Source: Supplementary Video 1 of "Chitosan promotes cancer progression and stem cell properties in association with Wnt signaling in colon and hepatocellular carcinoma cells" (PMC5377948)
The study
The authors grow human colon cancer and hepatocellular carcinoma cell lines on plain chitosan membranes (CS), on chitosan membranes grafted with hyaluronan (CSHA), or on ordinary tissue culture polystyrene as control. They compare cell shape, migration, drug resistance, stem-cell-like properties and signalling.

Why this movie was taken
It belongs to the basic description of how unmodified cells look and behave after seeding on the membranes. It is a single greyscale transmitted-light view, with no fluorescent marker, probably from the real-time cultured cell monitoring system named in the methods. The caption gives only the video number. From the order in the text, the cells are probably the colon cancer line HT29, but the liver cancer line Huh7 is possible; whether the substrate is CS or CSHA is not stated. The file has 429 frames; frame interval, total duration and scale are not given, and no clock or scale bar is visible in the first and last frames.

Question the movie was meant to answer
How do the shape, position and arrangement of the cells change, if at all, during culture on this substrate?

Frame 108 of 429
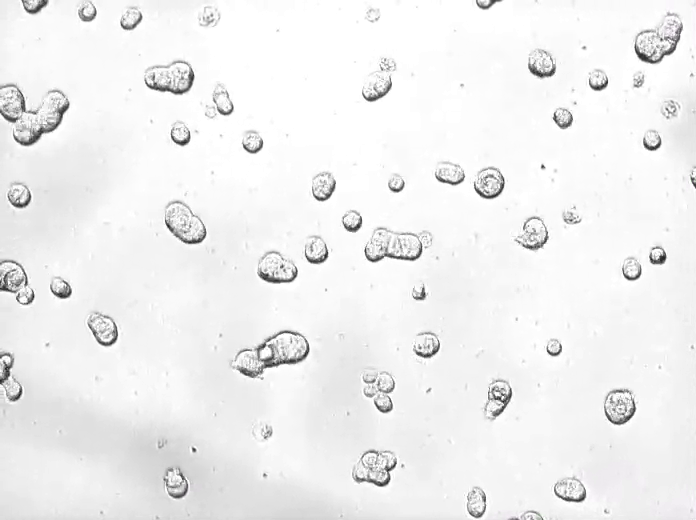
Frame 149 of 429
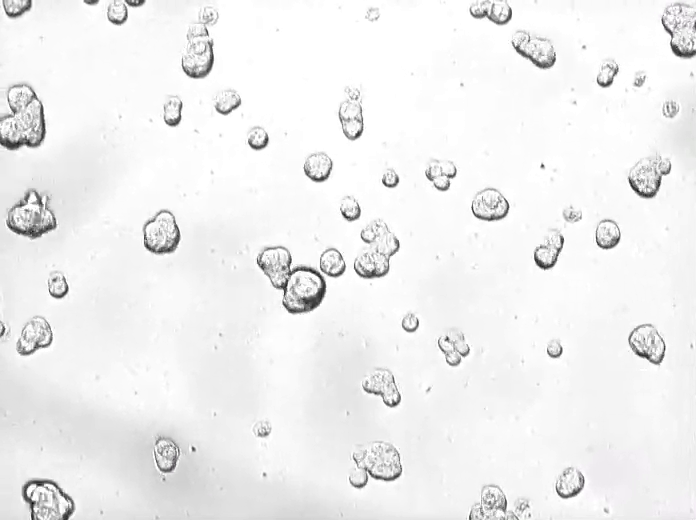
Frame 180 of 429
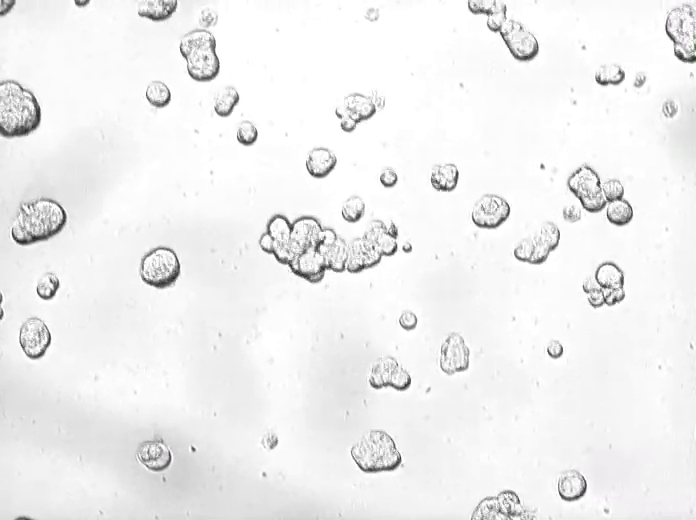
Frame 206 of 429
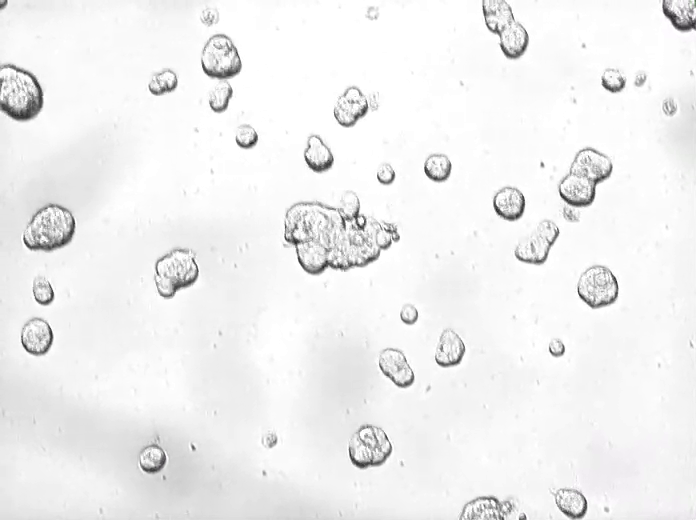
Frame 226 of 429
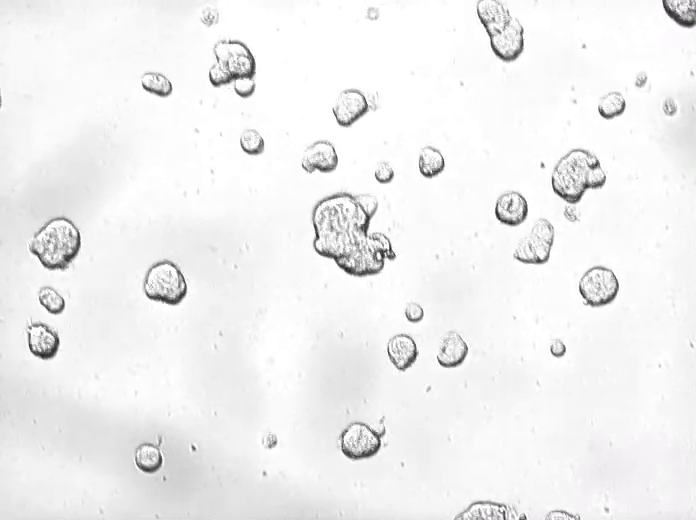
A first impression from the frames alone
Persistent cell-inside-a-cell appearance, possible entosis. This body shows a ring or crescent inside a smooth outer rim in many frames: a circle within a circle around 108 to 111, a crescent line at 135, a crescent notch at 147 to 159, and concentric contours again at 257 to 262. The notes explain loosening and compaction but not this internal structure. Epithelial cancer cells that lose matrix adhesion can push into neighbours by entosis, which depends on E-cadherin and RhoA/ROCK contractility. A weakly adhesive membrane should favour that. If real, the membrane would promote cannibalism as well as spheroids, and part of the fall in body number would be internalisation. A cell lying on top of its partner, a vacuole or a small lumen would look similar in transmitted light.

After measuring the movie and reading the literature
Ring inside cell clump is probably stacked cells
In one clump of colon cancer cells a circle appears inside the outline for hours at a time, but the clump was built from at least three cells and the inner disc shifts, pushes slightly at the edge and sinks back, so it is more likely a neighbour lying over or settling into the clump than a cell swallowed by another cell; the movie has no depth to prove either.

What cannot be tested comes first. This is one transmitted-light view without depth or label, so neither enclosure nor stacking can be proved, and everything below concerns one body in one movie.

The ring itself is real. A body right of centre shows an inner circle or crescent at 96-116, 128-149 and 240-262, with mottled stretches between. An interior ring score passed the 90th percentile of other bodies in 12 of 12 measured frames at 98-111, 4 of 4 at 112-125, but only 4 of 8 at 126-149, 7 of 30 at 150-239 and 4 of 7 at 240-264. It recurs rather than persists. The body was tracked from 108 to 288.

Entosis needs one cell inside another. This body came from a touching pair and a single cell that joined at about 31-37, and at 192 two lobes and a central disc show together. A contour about one cell wide, 17-19 pixels by eye and 14-20 by fit, is expected if one of several cells lies over, under or among the rest.

At 126-131 the disc reaches the outline and its dark edge shows at the rim and inside the group. The outline notch is 1.2-2.1 pixels deep, against a usual 0.67, with 5 of 8 frames at 124-131 above the body's own 90th percentile; it is normal again at 134. A plain lobe at 189-193 gives 1.9-4.0. The bulge is therefore modest, and a coarser solidity measure missed it. Elsewhere a bright bead makes the same ring inside an aggregate at 98-102 and hangs off it at 117.

Against my reading, the circle looks fully enclosed for hours before 117. The highest ring score belongs to another body, at (152,458), where a closed circle sits in one member of a pair at 155-162. It is the better cell-in-cell candidate, equally unproved.

The supplement identifies the movie as HT29 on chitosan, 0-72 h. The paper reports spheroids; passages and figures opened show nothing on internalisation. The one Huh7 pair examined showed no lasting ring, but it is a different line.

The nearest paper opened describes cells moving on top of each other as spheroids form; entosis after detachment is also known. Only the HT29-on-chitosan setting would be new.

Verdict: ring seen, entosis not supported, shifting stacked cells most likely, about 78%. Two-colour confocal stacks would decide.

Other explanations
1. Entosis, with or without later release: about 10%. For: roughly cell-sized closed circle for hours; release of 12-18% of inner cells is reported for other lines. Against: no single host cell can be identified in a body of at least three cells; the disc reaches the edge and is covered again within about 8 frames; no sustained shrinkage or bright vacuole seen. Missing tests: z-stacks, two-colour labels, LAMP1 or LC3, ROCK or E-cadherin block; none can be run on this movie.
2. Small lumen or vacuole: about 5%. For: thin contour at 243-262. Against: granular cell-like interior, distinct disc at 128-131.
3. Division inside the group: about 4%. For: area 989 to 1244 px from 108 to 156, central line at 246-262. Against: no clear division figure seen.
4. Refraction or focus contour only: about 3%. Against: moves independently of the rim. Saturated background and edge sharpening may strengthen the ring.
Identity error: excluded for 108-288 by tracking.

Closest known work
Nearest: PMC6361217 (opened): spheroid formation in non-adhesive culture by aggregation, compaction and growth, with discussion of cells rearranging to move on top of each other. Same: process and stage. Differs: mammary lines; no inner ring in the passages read. Left as new: only that such overlap can look like cell-in-cell in HT29 on chitosan, in 1 body.
PMC8358442 (opened): early OVCAR3 spheroids allow cell movement, penetration and coalescence, by two-colour confocal.
PMC5505699 (opened): entosis in about 10% of control 16HBE cells after 8 h suspension; confocal evidence.
PMC10787830 (opened): entosis in liver lines including Huh7, 6-14% after detachment; confocal.
PMC7225324 (opened): homotypic cell-in-cell on soft agar, 6 h; no HT29 data in passages returned.
PMC10907354 (opened): review; detachment model, release of inner cells.
Checks found no report of entosis in HT29 or on chitosan; titles and abstracts only.

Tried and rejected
Ring scores 1 and 2 void: fitted noise or the outer rim, did not separate target from other bodies (a check medians 16.9 for others, 12.7-24.5 for target windows), and hand centres for 98-107 were about 15 px off. Score 3 kept with limits: repeated looks at the same bodies, and the highest score of all (24.5; target maximum 16.8) was another body at (152,458). Solidity as a bulge test failed because the smoothed mask blunts the outline; its notch-depth replacement was chosen after that failure and is modest evidence. Tracking failed at 96-106 and from 294. Huh7 rejected as a negative control.

